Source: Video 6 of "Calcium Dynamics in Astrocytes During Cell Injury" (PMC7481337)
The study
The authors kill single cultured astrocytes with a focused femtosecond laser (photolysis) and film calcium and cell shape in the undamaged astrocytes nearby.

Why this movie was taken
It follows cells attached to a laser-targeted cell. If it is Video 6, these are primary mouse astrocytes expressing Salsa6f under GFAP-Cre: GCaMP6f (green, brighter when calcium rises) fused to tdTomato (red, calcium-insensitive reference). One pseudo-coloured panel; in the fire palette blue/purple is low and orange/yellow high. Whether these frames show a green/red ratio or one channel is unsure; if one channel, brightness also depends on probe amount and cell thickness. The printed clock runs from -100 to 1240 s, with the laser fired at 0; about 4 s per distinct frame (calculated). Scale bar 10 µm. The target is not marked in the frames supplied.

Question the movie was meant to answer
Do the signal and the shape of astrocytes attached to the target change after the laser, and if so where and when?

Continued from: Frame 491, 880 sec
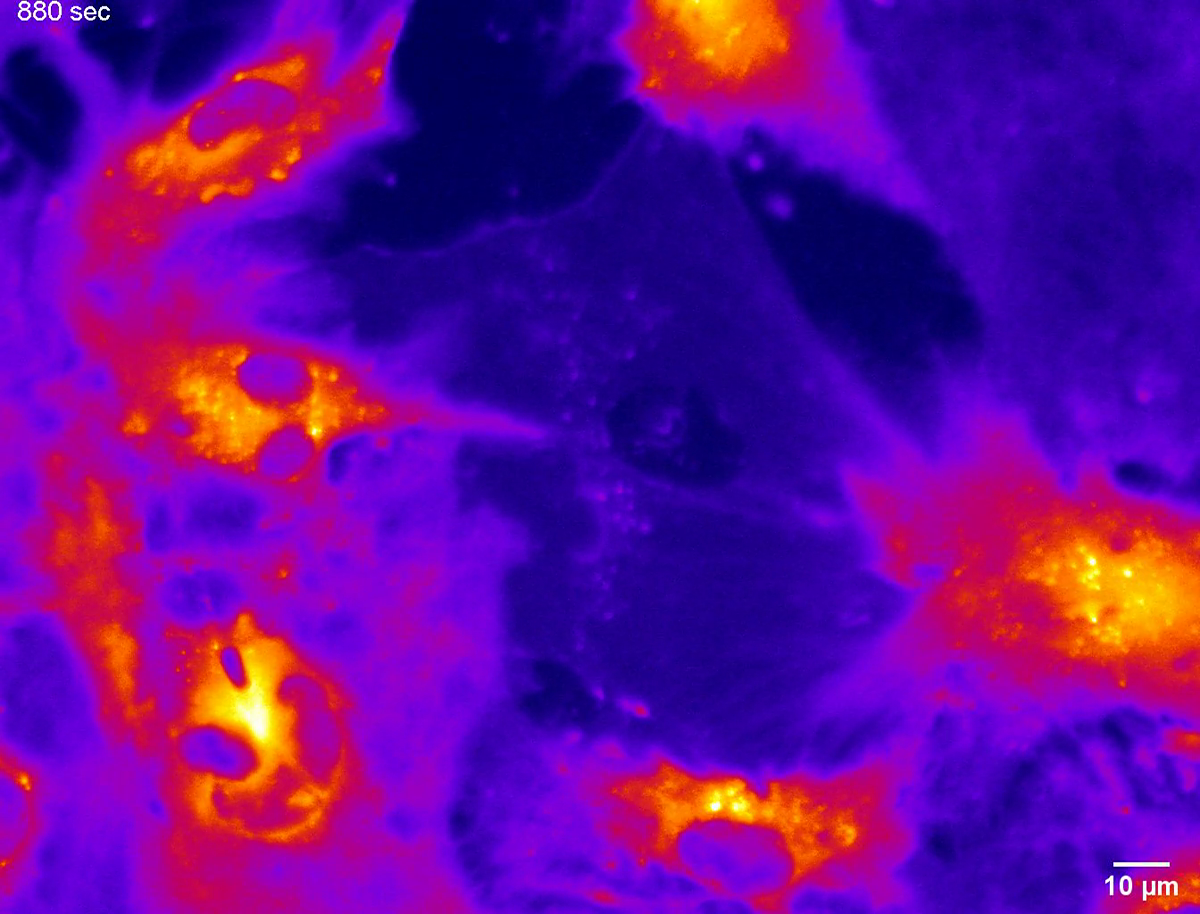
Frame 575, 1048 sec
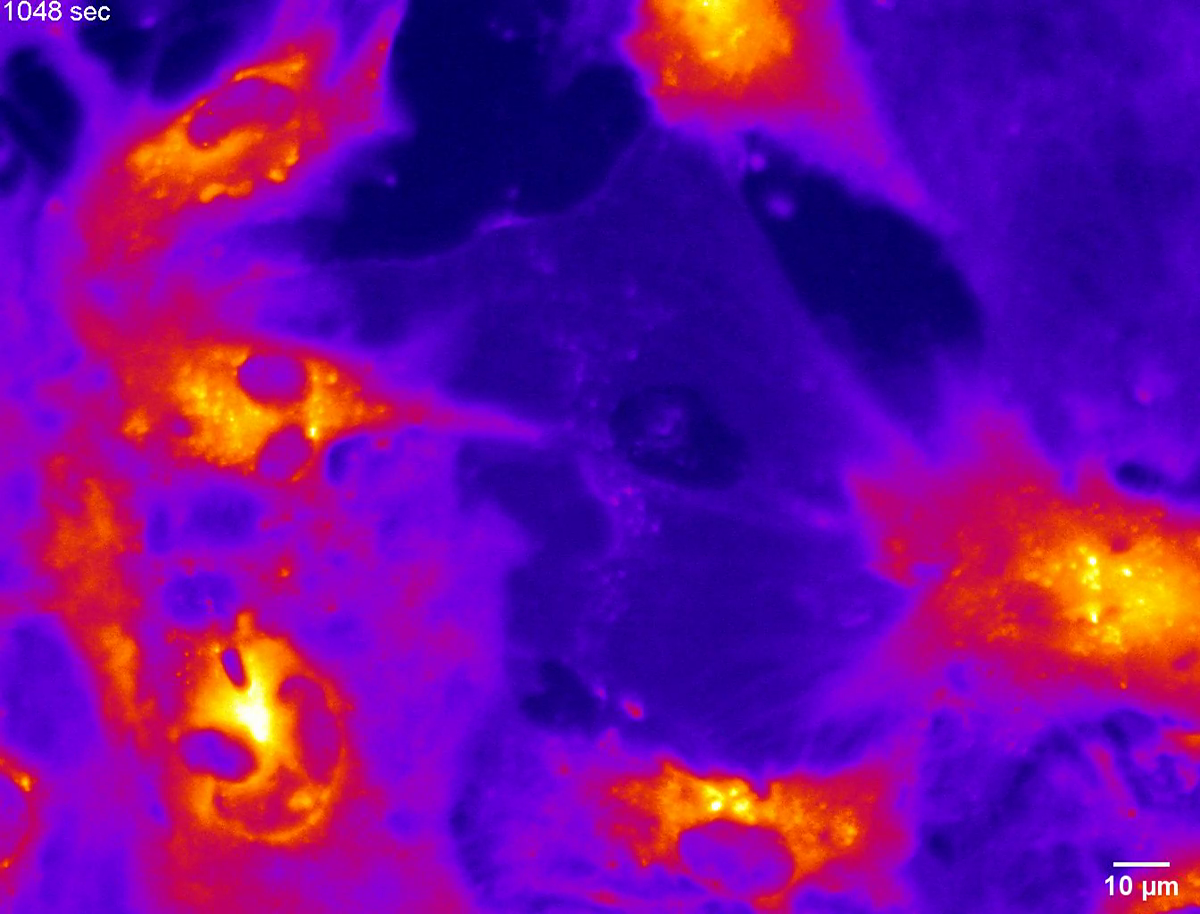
The dim sheet ruffles a second time. After the earlier bright line fades, the middle of its upper margin pushes out by about 3 µm between roughly 920 and 1000 s, then brightens into a short line that sweeps back again by 1048 s. An edge that advances, folds back and repeats is hard to explain by a slack remnant, and fits actin-driven protrusion in a living, weakly expressing astrocyte. In other cultures of laser-killed astrocytes, neighbours touching the dead cell also increase their ruffling within minutes (PMC5927416).

The dead cell's remnant is probably slipping over this sheet. Its left margin draws gradually toward the dark nuclear region by a few micrometres, opening a darker gap below the left-hand process, and the nearby puncta shift the same way, largely as a group. At 536 s I thought these might be trapped in a residual cytoskeleton or stuck to a surface; their movement with the margin now favours the first.

The upper astrocyte retracts only slightly more, mostly at its left corner. The right-hand fan and left-hand process hold. Brief local flashes recur near the upper-left and upper astrocytes, but no neighbour shows a sustained calcium rise.

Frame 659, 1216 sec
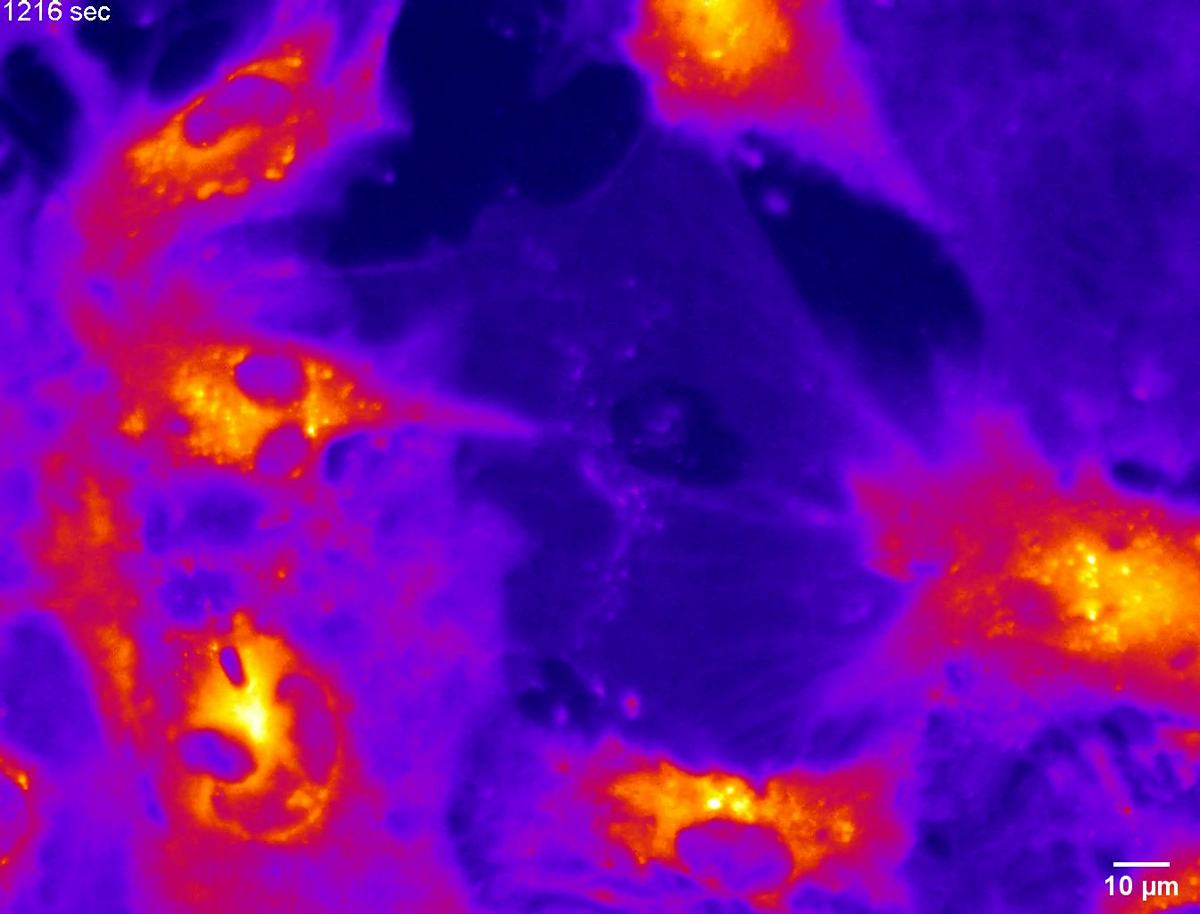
The dim sheet enters a third cycle of edge activity. After its second folded line fades, the middle of the upper margin is smooth and concave, then turns ragged and advances about 3-4 µm into the gap by 1216 s. Outward pushes at intervals of about 200 s, each earlier one followed by backward folding, point to cyclic lamellipodial protrusion and ruffling, so a living, weakly expressing astrocyte beneath the emptied cell is now the best explanation.

The left margin of the dead cell's remnant has nearly stopped drawing in. Its puncta line up more tightly along it, perhaps because membrane has folded there. In the small cleft above the lower cell, a rounded body appears by about 1160 s, probably a bleb or shed fragment.

Brief calcium signals also continue in single cells: part of the upper-left astrocyte flashes at 1196 s, and the lower astrocyte brightens to one side of its nucleus at 1212-1216 s, starting from a small spot, as expected of local ER release that spreads within one cell. The upper astrocyte, right-hand fan and left-hand process barely move, so the intact neighbours seem near balance mechanically.

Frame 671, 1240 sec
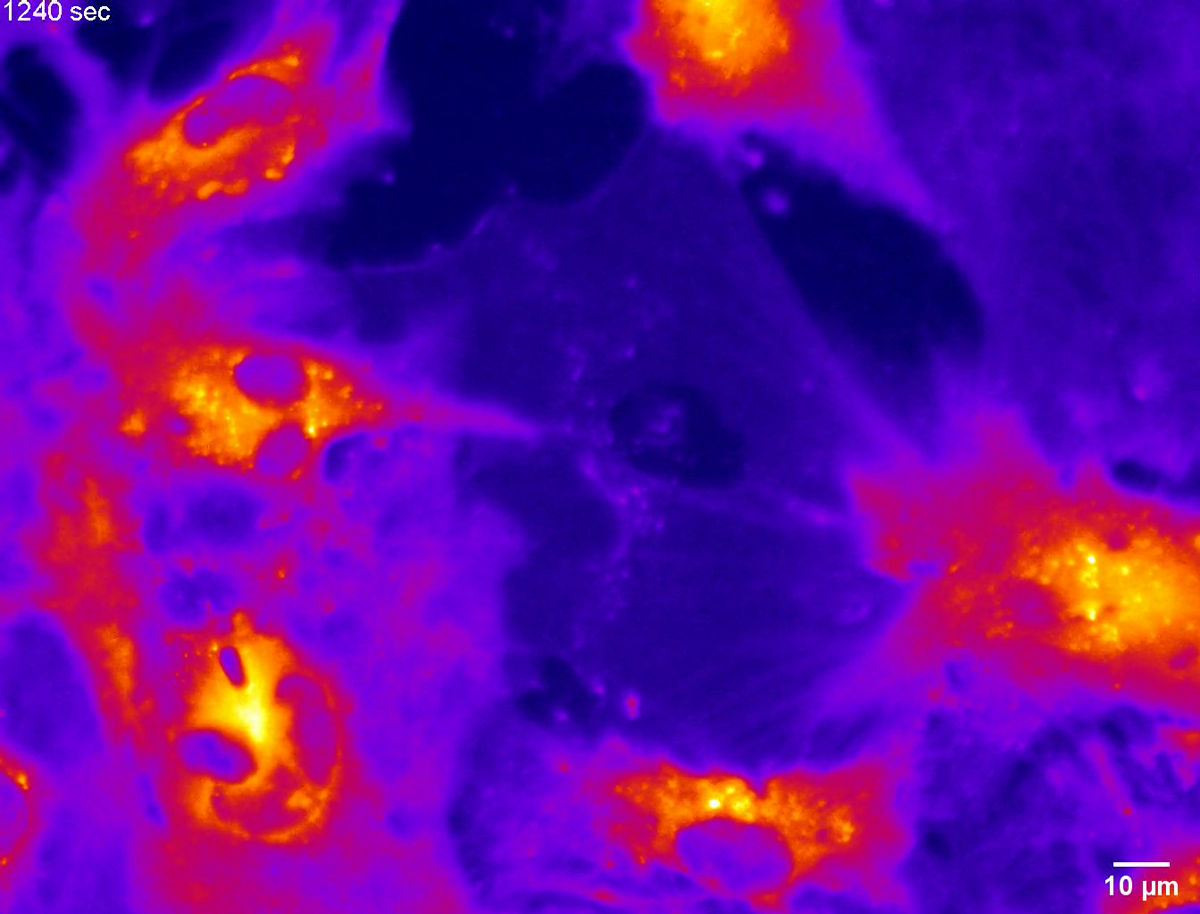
The lower astrocyte's brief calcium signal ends: the cytoplasm beside its nucleus, bright at 1216 s, is back to its earlier level by 1220 s, while other cells change little. Clearance within one 4 s frame suggests a small, local release quickly removed by pumps. No neighbour starts a large rise afterward.

The dim sheet's edge turns over again. The part of its upper margin that had just pushed outward gathers into a short bright line with small points and makes no clear further advance, as expected at the start of another backward fold. The sheet's left margin and puncta hold still, and the intact cells keep their borders.

The recording thus ends with the early, widespread brightening gone, but with brief calcium signals still appearing in single cells. Shape changed later and selectively: the right-hand fan broadened over minutes, the upper sheet emptied mainly by 528 s, and the dim sheet ruffled in cycles. That delay suggests slower responses outlasting the first signal, though whether calcium triggered them remains untested here.

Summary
Cultured astrocytes share tension through contacts and can signal damage chemically. From -100 to -4 s the cells were quiet. At 0 s the central, two-nucleus astrocyte, the probable target, lost its smooth nuclear outline, while astrocytes across the field brightened about 1.4-1.6 fold within one 4 s interval. Half to two-thirds of that was gone by 52 s; the rest faded over several minutes. Single cells then pulsed: the lobed-nucleus cell about every 8 s until 28 s, the upper-left cell about every 12 s from 48 to 84 s, and brief local flashes to the end. The target emptied in place, fading by about a third at 52 s and leaving puncta, so soluble probe probably escaped through torn membrane.

Shape changed later. The right-hand neighbour broadened its prongs into a fan by 388 s, probably by actin-driven protrusion. A sheet about 20 µm wide below the upper astrocyte lost its probe in place by 528 s, with blebs, more like leakage than retraction; the remaining border drew back only a few micrometres. A dim sheet, probably a weakly expressing cell under the target, ruffled in cycles from about 775 s.

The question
Yes, with limits. Signal changed first: cells near and far brightened between the -4 and 0 s frames, then some pulsed. Pulses confined to single cells make calcium a likely cause, though an offset in dim areas, saturation in the brightest cells and a possible focus change mean the size of the first rise is uncertain. No spreading order was resolved.

Shape changed selectively. The right-hand fan formed between about 136 and 388 s. The upper sheet emptied mainly at 420-528 s, and may be a cell margin or a second dying cell. The left-hand process barely moved. No clear increase in vesicles was seen in the neighbours. The target is inferred, and with no unshot control, causation is not shown.

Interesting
First, calcium spikes after the shot were faster than the 4 s frames could follow, and local flashes were rare before it. In another laser study, one cell's death instead lowered spontaneous activity (PMC9364045). Sure that single cells pulsed, unsure of the true rhythm; test with faster imaging, with and without apyrase or a gap-junction blocker.

Second, the upper sheet drained without moving its edge and left a bleb-like oval. A neighbour, or part of one, may have ruptured minutes after the shot. Moderately sure it was not a simple retraction; test with propidium iodide and a membrane label.

Third, the dim sheet's margin advanced and folded back near 780 and 1010 s and advanced again by 1216 s. Repetition favours a living cell ruffling beside the remains, as reported around laser-killed astrocytes (PMC5927416). Fairly sure; test with a viability dye and an F-actin reporter.

